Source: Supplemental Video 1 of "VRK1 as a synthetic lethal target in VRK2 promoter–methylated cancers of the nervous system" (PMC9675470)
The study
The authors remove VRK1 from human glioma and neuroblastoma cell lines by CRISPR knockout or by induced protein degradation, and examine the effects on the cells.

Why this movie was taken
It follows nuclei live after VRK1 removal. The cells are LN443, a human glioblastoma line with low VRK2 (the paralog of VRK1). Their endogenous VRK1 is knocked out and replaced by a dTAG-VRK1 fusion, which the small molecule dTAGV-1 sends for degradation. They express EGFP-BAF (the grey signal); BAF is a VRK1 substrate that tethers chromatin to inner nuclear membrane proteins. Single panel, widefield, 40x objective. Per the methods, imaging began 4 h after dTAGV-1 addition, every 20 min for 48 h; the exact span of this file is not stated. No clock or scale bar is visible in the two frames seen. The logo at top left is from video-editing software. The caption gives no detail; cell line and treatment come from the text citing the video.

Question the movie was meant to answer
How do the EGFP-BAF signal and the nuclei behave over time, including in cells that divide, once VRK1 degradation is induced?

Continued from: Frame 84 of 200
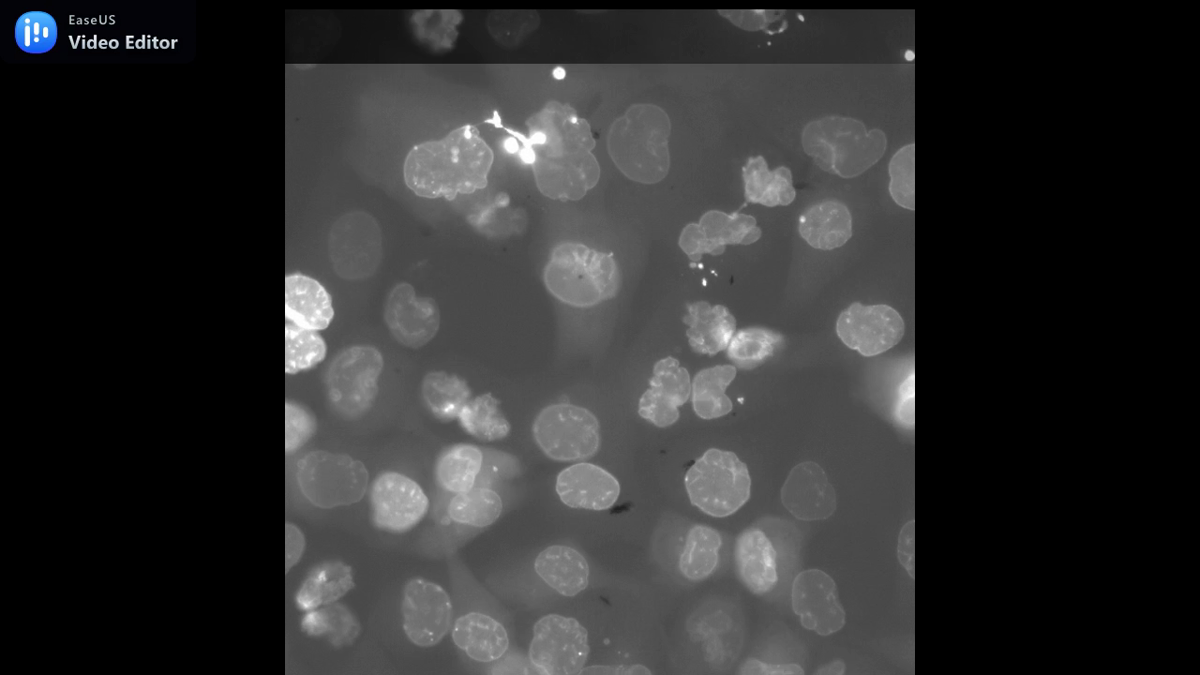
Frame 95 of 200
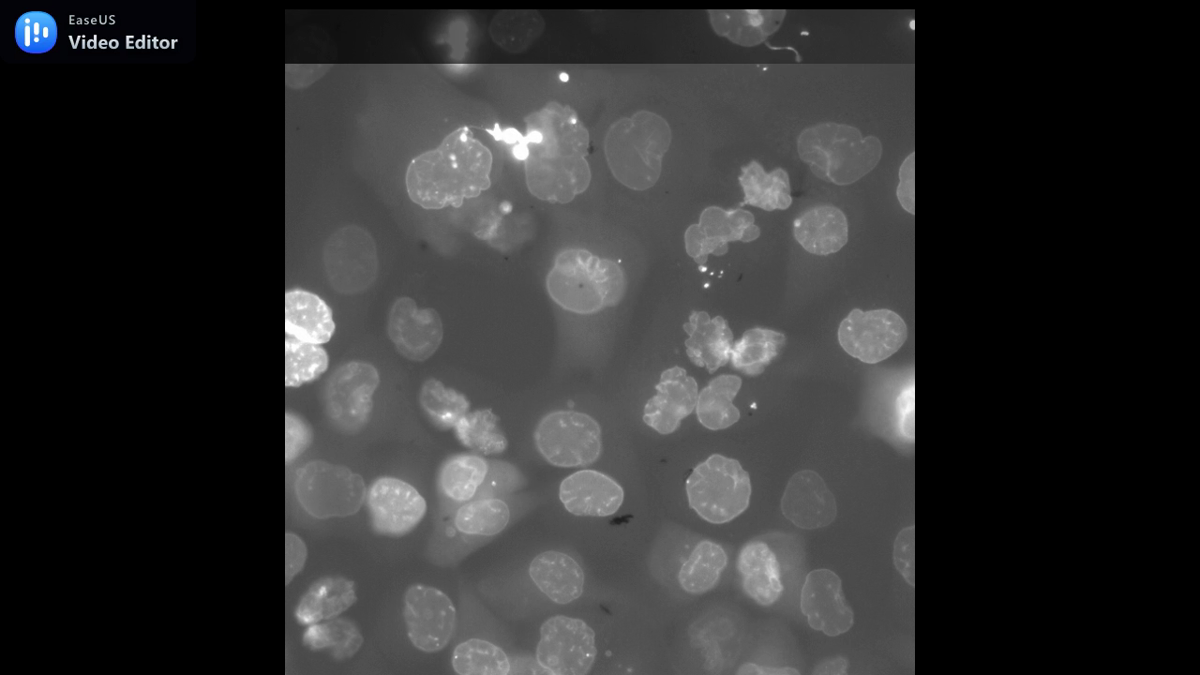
The cell at the upper edge continues through mitosis. By the next new image its ragged, BAF-coated mass has become a compact bar with side projections, probably a metaphase plate seen edge-on, which strengthens the earlier prometaphase reading. Blurring as the cell rounds up and the dimmed strip over it prevent judging how much BAF has left the chromosomes, but BAF clearly still marks the bar.

Another nucleus at that edge shows a full, lobed outline, and the BAF-positive thread that has hung from it since the start of the movie, bunched up in recent images, extends again as a curl. A link that lasts and changes length like this could be a broken chromatin bridge or DNA drawn out of the nucleus. The intensely bright branched thread between two large nuclei gathers into beads while a fine strand still reaches one nucleus, suggesting slack or retracting extranuclear DNA, although an aggregate is possible.

The newest daughters flatten further, and their glare resolves into lobed, crumpled BAF-rich envelopes still joined at a bright contact. The crescent's strand persists but shortens. The diffuse-BAF cell's daughters move apart; the lower one stays a smooth oval with a small round body beside it, while the upper one is brighter and folded.

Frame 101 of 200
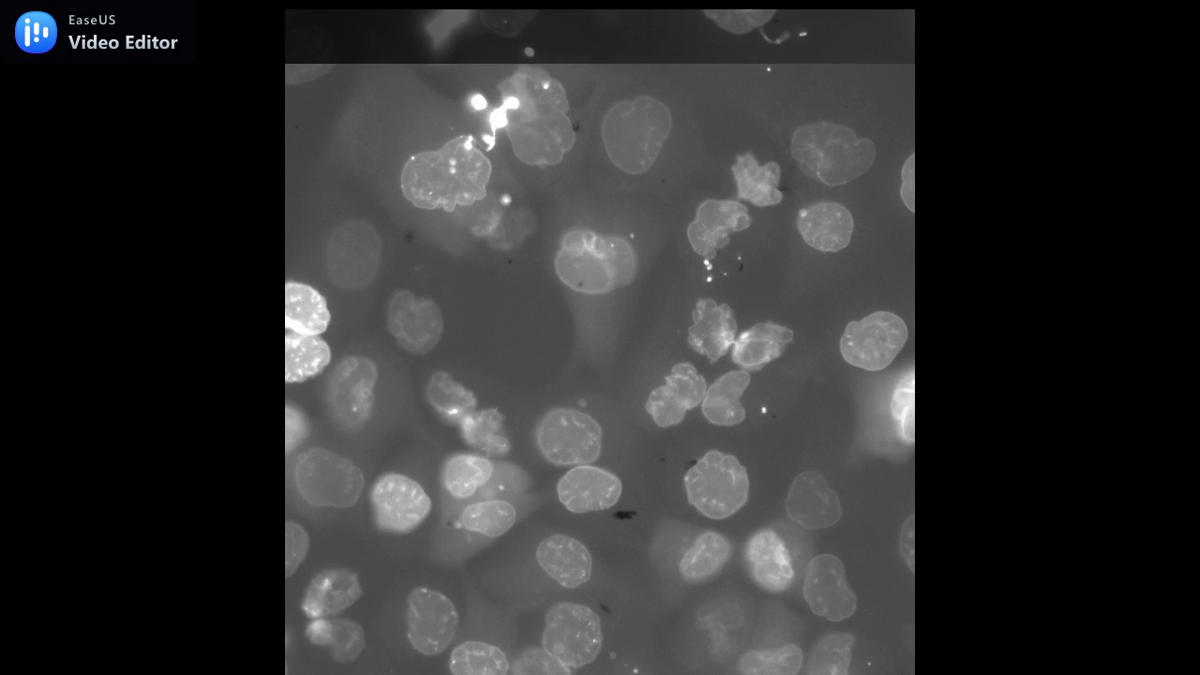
The mitotic cell at the upper edge goes through anaphase over about two time points. Its BAF-coated bar gives way to two bright masses lying side by side and still joined by signal between them, before one slides out of view. From the first ragged mass to two masses takes perhaps 40 to 80 minutes, so chromosomes that keep BAF can still segregate without a long stall. The signal between the masses could be bridging chromatin, but blur prevents a firm reading.

The nuclei also keep remodelling. In the central undivided nucleus, the fan of BAF-positive streaks collapses into fewer creases, leaving two overlapping rounded lobes. Folds that rearrange this quickly favour a slack envelope moved by the cytoskeleton over fixed chromatin clumps, though nuclear rotation could contribute. The multilobed crescent becomes more compact and now almost meets its notched sister. Their strand is too short to follow, so the bridge could be slack, hidden or resolved, and tension no longer readily explains the lobes.

Between the two large nuclei, the brilliant beads swing round and one moves apart, while the chain now reaches toward the other nucleus's bright spot. Whether this mobile extranuclear body is BAF-coded DNA or an aggregate remains unresolved.

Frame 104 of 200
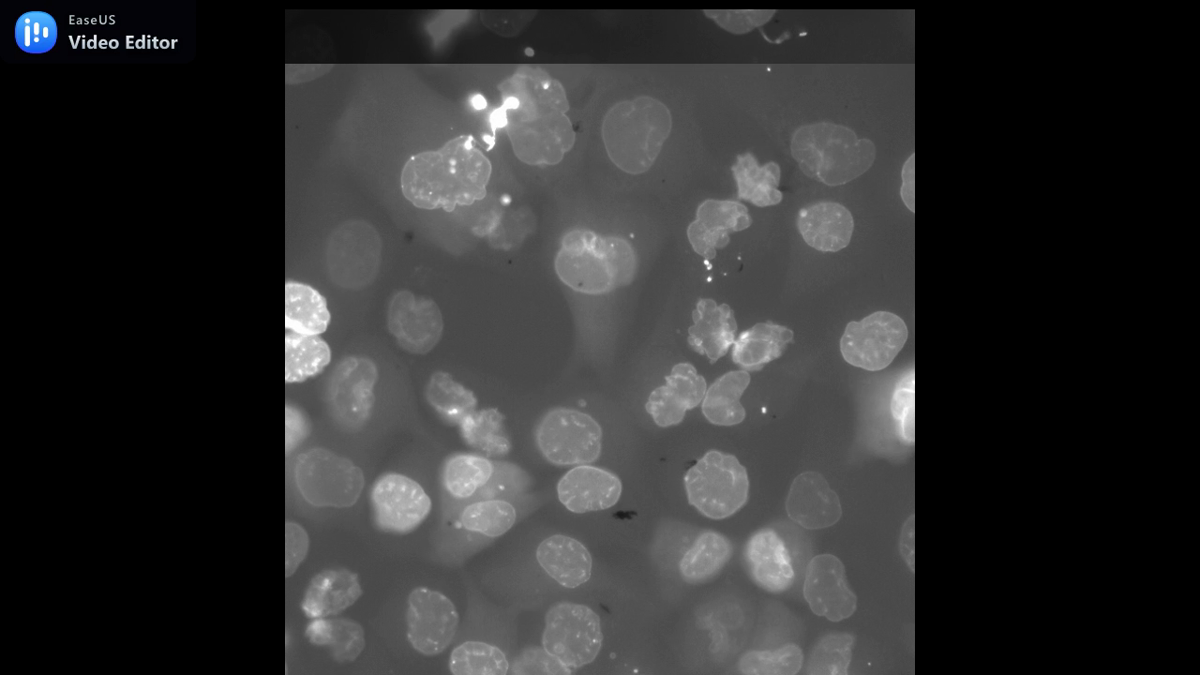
The nuclei and the EGFP-BAF signal do not visibly change. Even the bright extranuclear beads, which swung round during the last step, and the loose specks stay in place, so this is most likely one time point repeated. It says nothing about whether the sister links, the envelope folds or the separating chromosome masses at the upper edge are stable.

The held view does show the contrast built up so far. Daughters of cells that kept BAF on their condensed chromosomes have scalloped, lobed envelopes and BAF-rich contacts with their sisters, while many nuclei not seen to divide here remain oval with smooth rims. That supports faulty post-mitotic reassembly as the main source of deformity, although some nuclei with no observed division are also lobed and may have divided before imaging began. In the central nucleus, the two overlapping outlines could also be two stacked nuclei in one cell, rather than lobes of one.

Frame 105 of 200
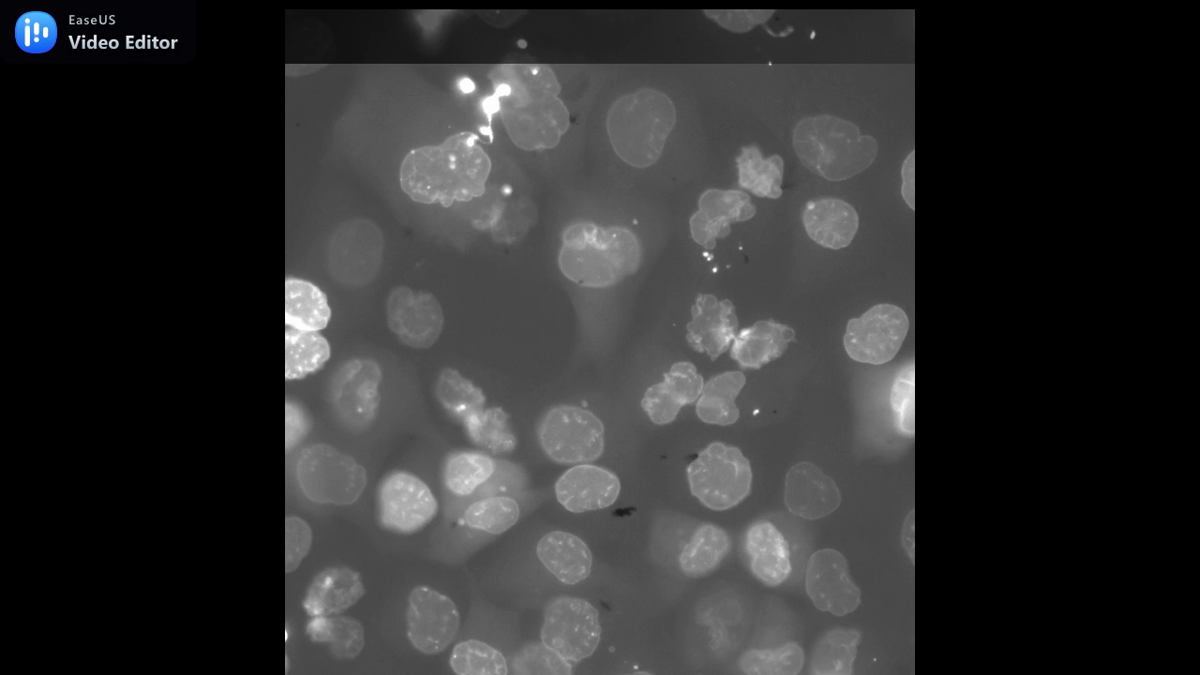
The nuclei shift only slightly over what appears to be one new time point, but that movement tests their connections. As the upper of the two large nuclei moves away from the lower one, the brilliant beads travel with it, and the link toward the lower nucleus's bright spot draws out into a longer, finer strand. Thinning between beads as the ends separate suggests one continuous, deformable thread attached at or near both nuclei. That modestly favours BAF-coated DNA, possibly an old chromatin bridge, over a loose aggregate, although a sticky aggregate caught between the cells could also stretch.

The central nucleus keeps its bright creases, while the lobes beside them become a little more distinct, so its slack folds are still rearranging slowly. The scalloped sister pairs keep their shapes and their BAF-rich contacts, showing no sign of smoothing or resolving. The dividing cell at the upper edge slips further out of view, so whether its two chromosome masses rebuild normal nuclei cannot be followed. I see no new mitotic entry.

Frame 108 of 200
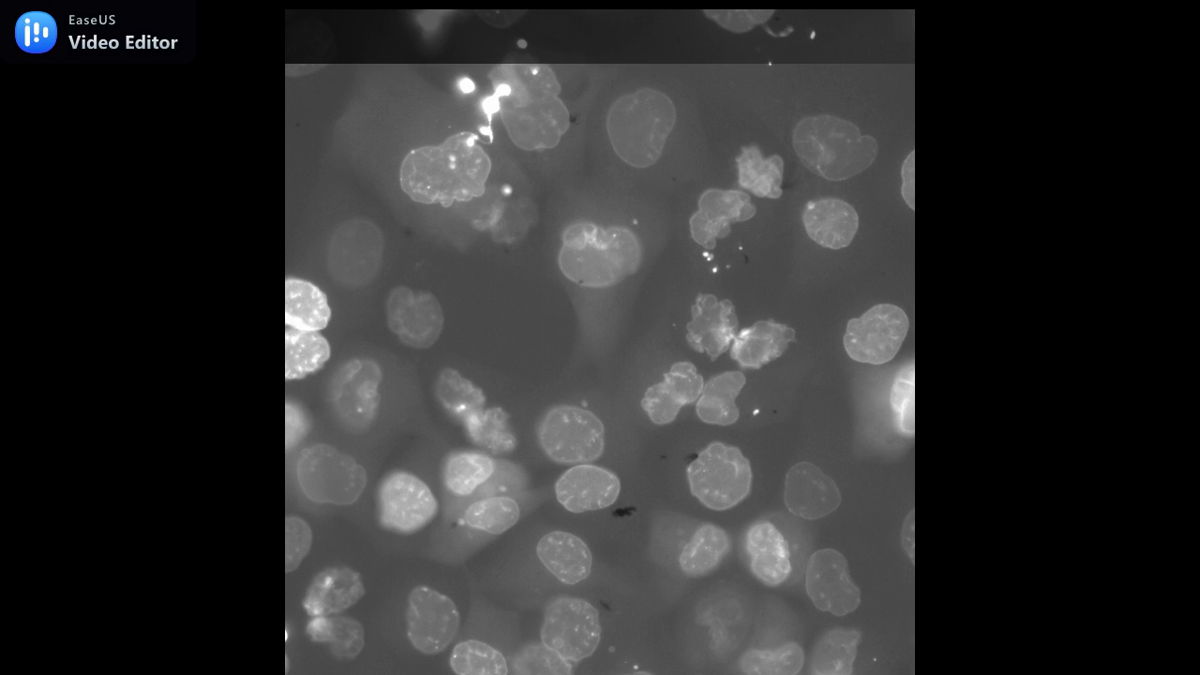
The nuclei and the EGFP-BAF signal do not visibly change. The fine strand running from the brilliant beads, the creases of the central nucleus and even the loose extranuclear specks all stay exactly in place, so this is most likely the same time point repeated. It gives no evidence that the thread is stably anchored, that the sister contacts resist separation or that the folds have settled.

The hold again lasts about four video frames, which supports the earlier estimate of the spacing between time points. No nucleus enters or leaves mitosis, and the lobed sister pairs can be judged again only when the cells next move.

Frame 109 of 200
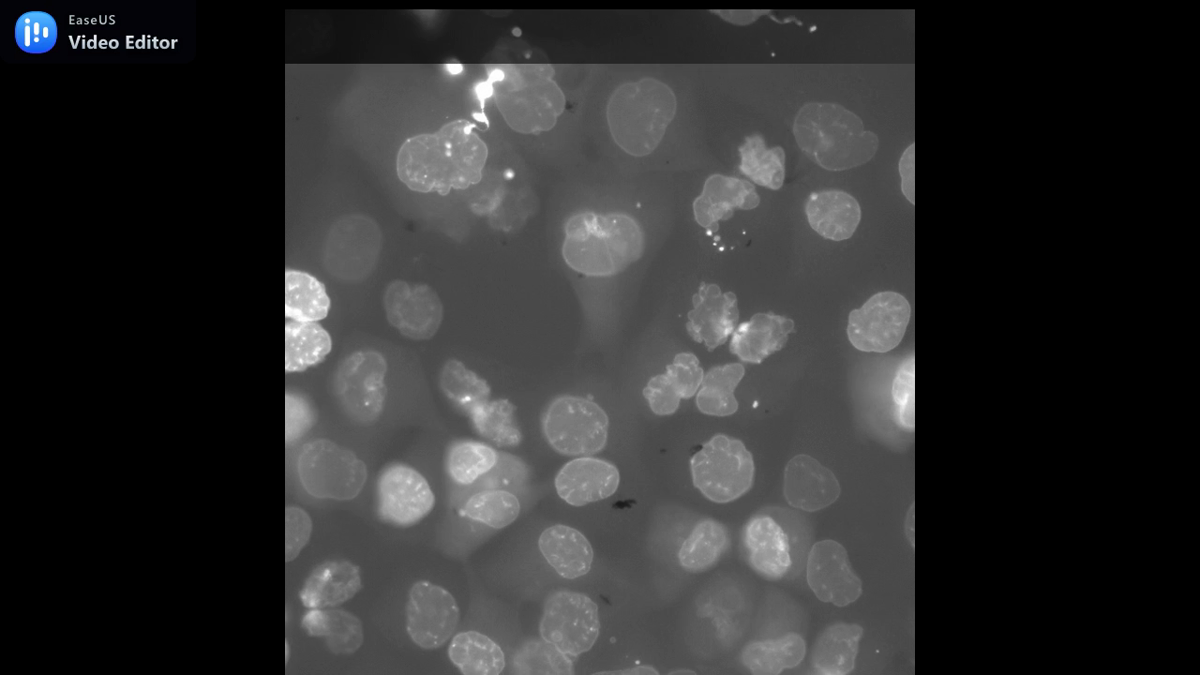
The slack envelope of the central nucleus keeps rearranging over about one new time point. Its bright creases gather more tightly at the indentation, and fine lines now fan from them across the larger lobe. Return of a fan after its earlier collapse fits reversible folding, perhaps driven by cytoskeletal forces at the indentation, although slight rotation or overlap of two nuclei could look similar.

The trailing BAF-positive thread at the upper edge uncoils into a longer, wavy strand, so it behaves as flexible material under changing tension, as extranuclear DNA might. Between the two large nuclei, the beaded thread keeps a curved loop toward the lower nucleus, suggesting its end is not taut. The specks beside the lobed nucleus spread into an arc, and some look small and round, compatible with micronuclei or debris.

The scalloped sisters stay lobed, with bright contacts. Much of the common nuclear displacement is field drift, and I see no new mitotic entry.

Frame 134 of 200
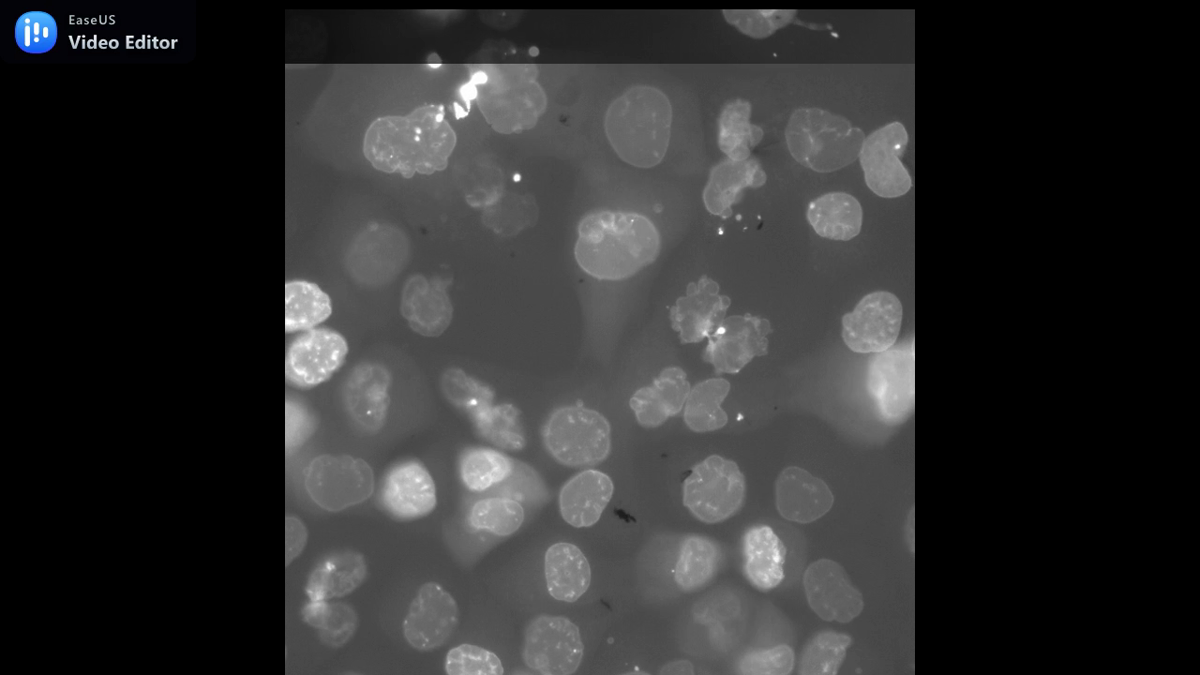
Post-mitotic nuclei become more deeply scalloped over about seven time points, while their sister contacts persist. In one pair, the envelopes spread into petal-like lobes around a brighter, more compact BAF focus at the junction. This fits unresolved chromatin holding both nuclei at one point as the cells flatten, although pulling around a shared centrosome region could also shape the lobes.

The beaded thread between the two large nuclei loses its visible loop to the lower nucleus. Its end is now a short wedge, facing the bright spot that nucleus has long carried. A stretched strand has probably broken, though it could have thinned below detection; DNA and a sticky aggregate both remain possible.

The central nucleus rounds out as its fan of creases becomes small pockets along one side, again favouring mobile envelope folds. A smaller nucleus to its left gains a faint protrusion, perhaps a bleb where the lamina is weak. I see no clear mitotic entry.

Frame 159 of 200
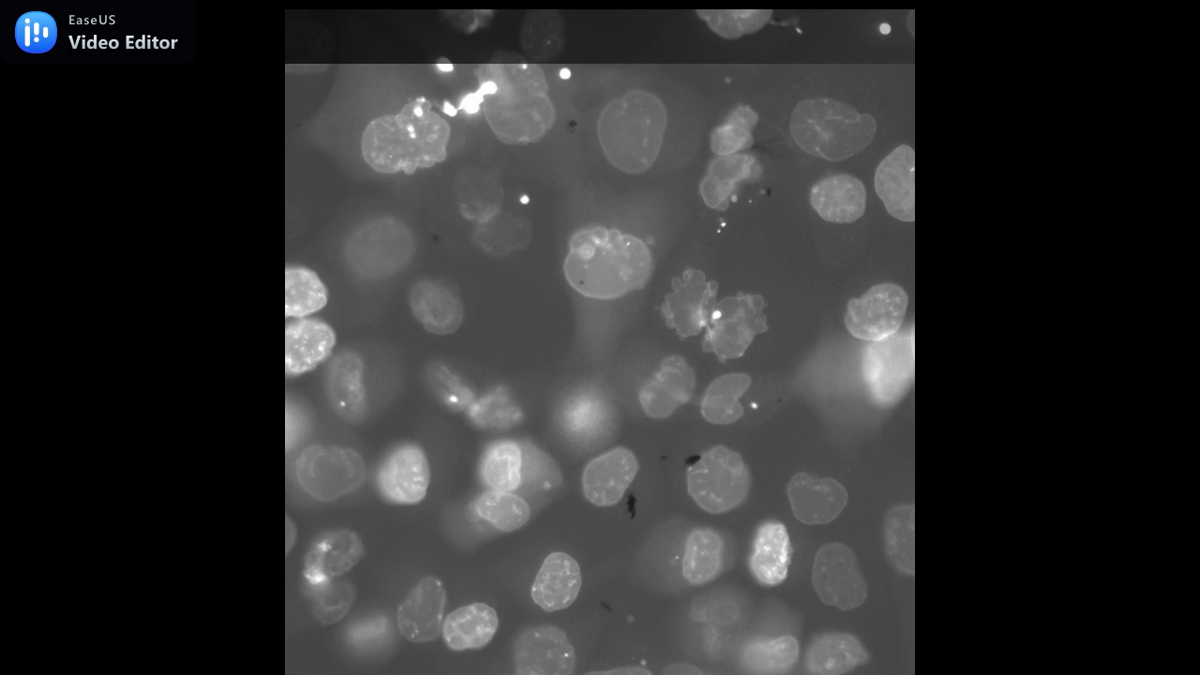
An interphase nucleus just below the central one, which had an intact BAF rim, a small bleb and internal foci, gives way within about one time point to a bright, blurred mass. This is probably mitotic rounding with envelope breakdown. The cell stays rounded for about five more time points (over an hour and a half by the methods' interval) without visible daughters, which suggests slow mitosis, though detachment or death could look similar. Blur prevents judging whether BAF coats its chromosomes. At the lower left edge, another folded nucleus rounds up and becomes a blurred bar, possibly a chromosome plate.

The petal-like sisters keep sharp lobes around a compact BAF focus, so their junction persists. The lobed pair just below instead draws apart, so not all sister contacts are permanent. In the central nucleus, the pockets become rounded compartments along one side, consistent with local herniation or folding.

The beaded material again tapers toward the lower large nucleus, so the break proposed last time is less certain. The faint protrusion on the smaller nucleus disappears, suggesting a transient bleb or fold.

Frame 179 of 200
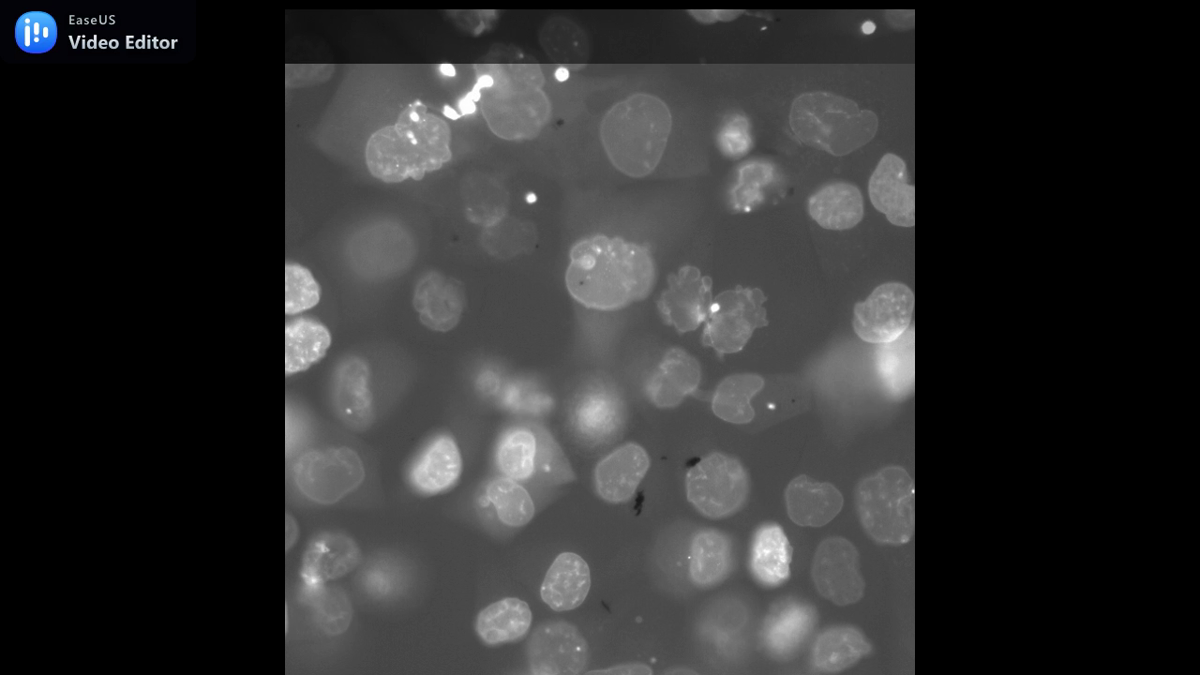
Several cells with previously enclosed nuclei now round up, including joined sister pairs from earlier faulty divisions. Most telling, the multilobed crescent and its notched sister, the pair earlier tied by a probable chromatin bridge, change together: both nuclei turn compact and bright within about one time point, one round and one ragged. Such synchrony suggests shared cytoplasm or linked sisters entering mitosis, but pyknosis during cell death could look the same. They are only about 12–14 h past their own birth by the methods' interval, short for a full cell cycle, which leans toward death.

Near the lower right edge, a rimmed, curved nucleus gives way within one time point to a bright ragged mass and then a blurred bar, probably a new mitosis with BAF still on the chromosomes. A rimmed nucleus at the lower left loses its outline as abruptly and stays a diffuse, out-of-focus glow, probably mitotic rounding; the bar beside it fades from view. Another pair loses sight of its bright junction as both nuclei blur and round, so that contact may be hidden rather than resolved.

The central cell noted last time remains rounded for about five more time points without daughters, strengthening delayed mitosis or death over ordinary division.

The petal-like sisters keep their lobes and BAF-rich focus. The pair said to draw apart now shows a faint process between its nuclei, so some connection may persist.

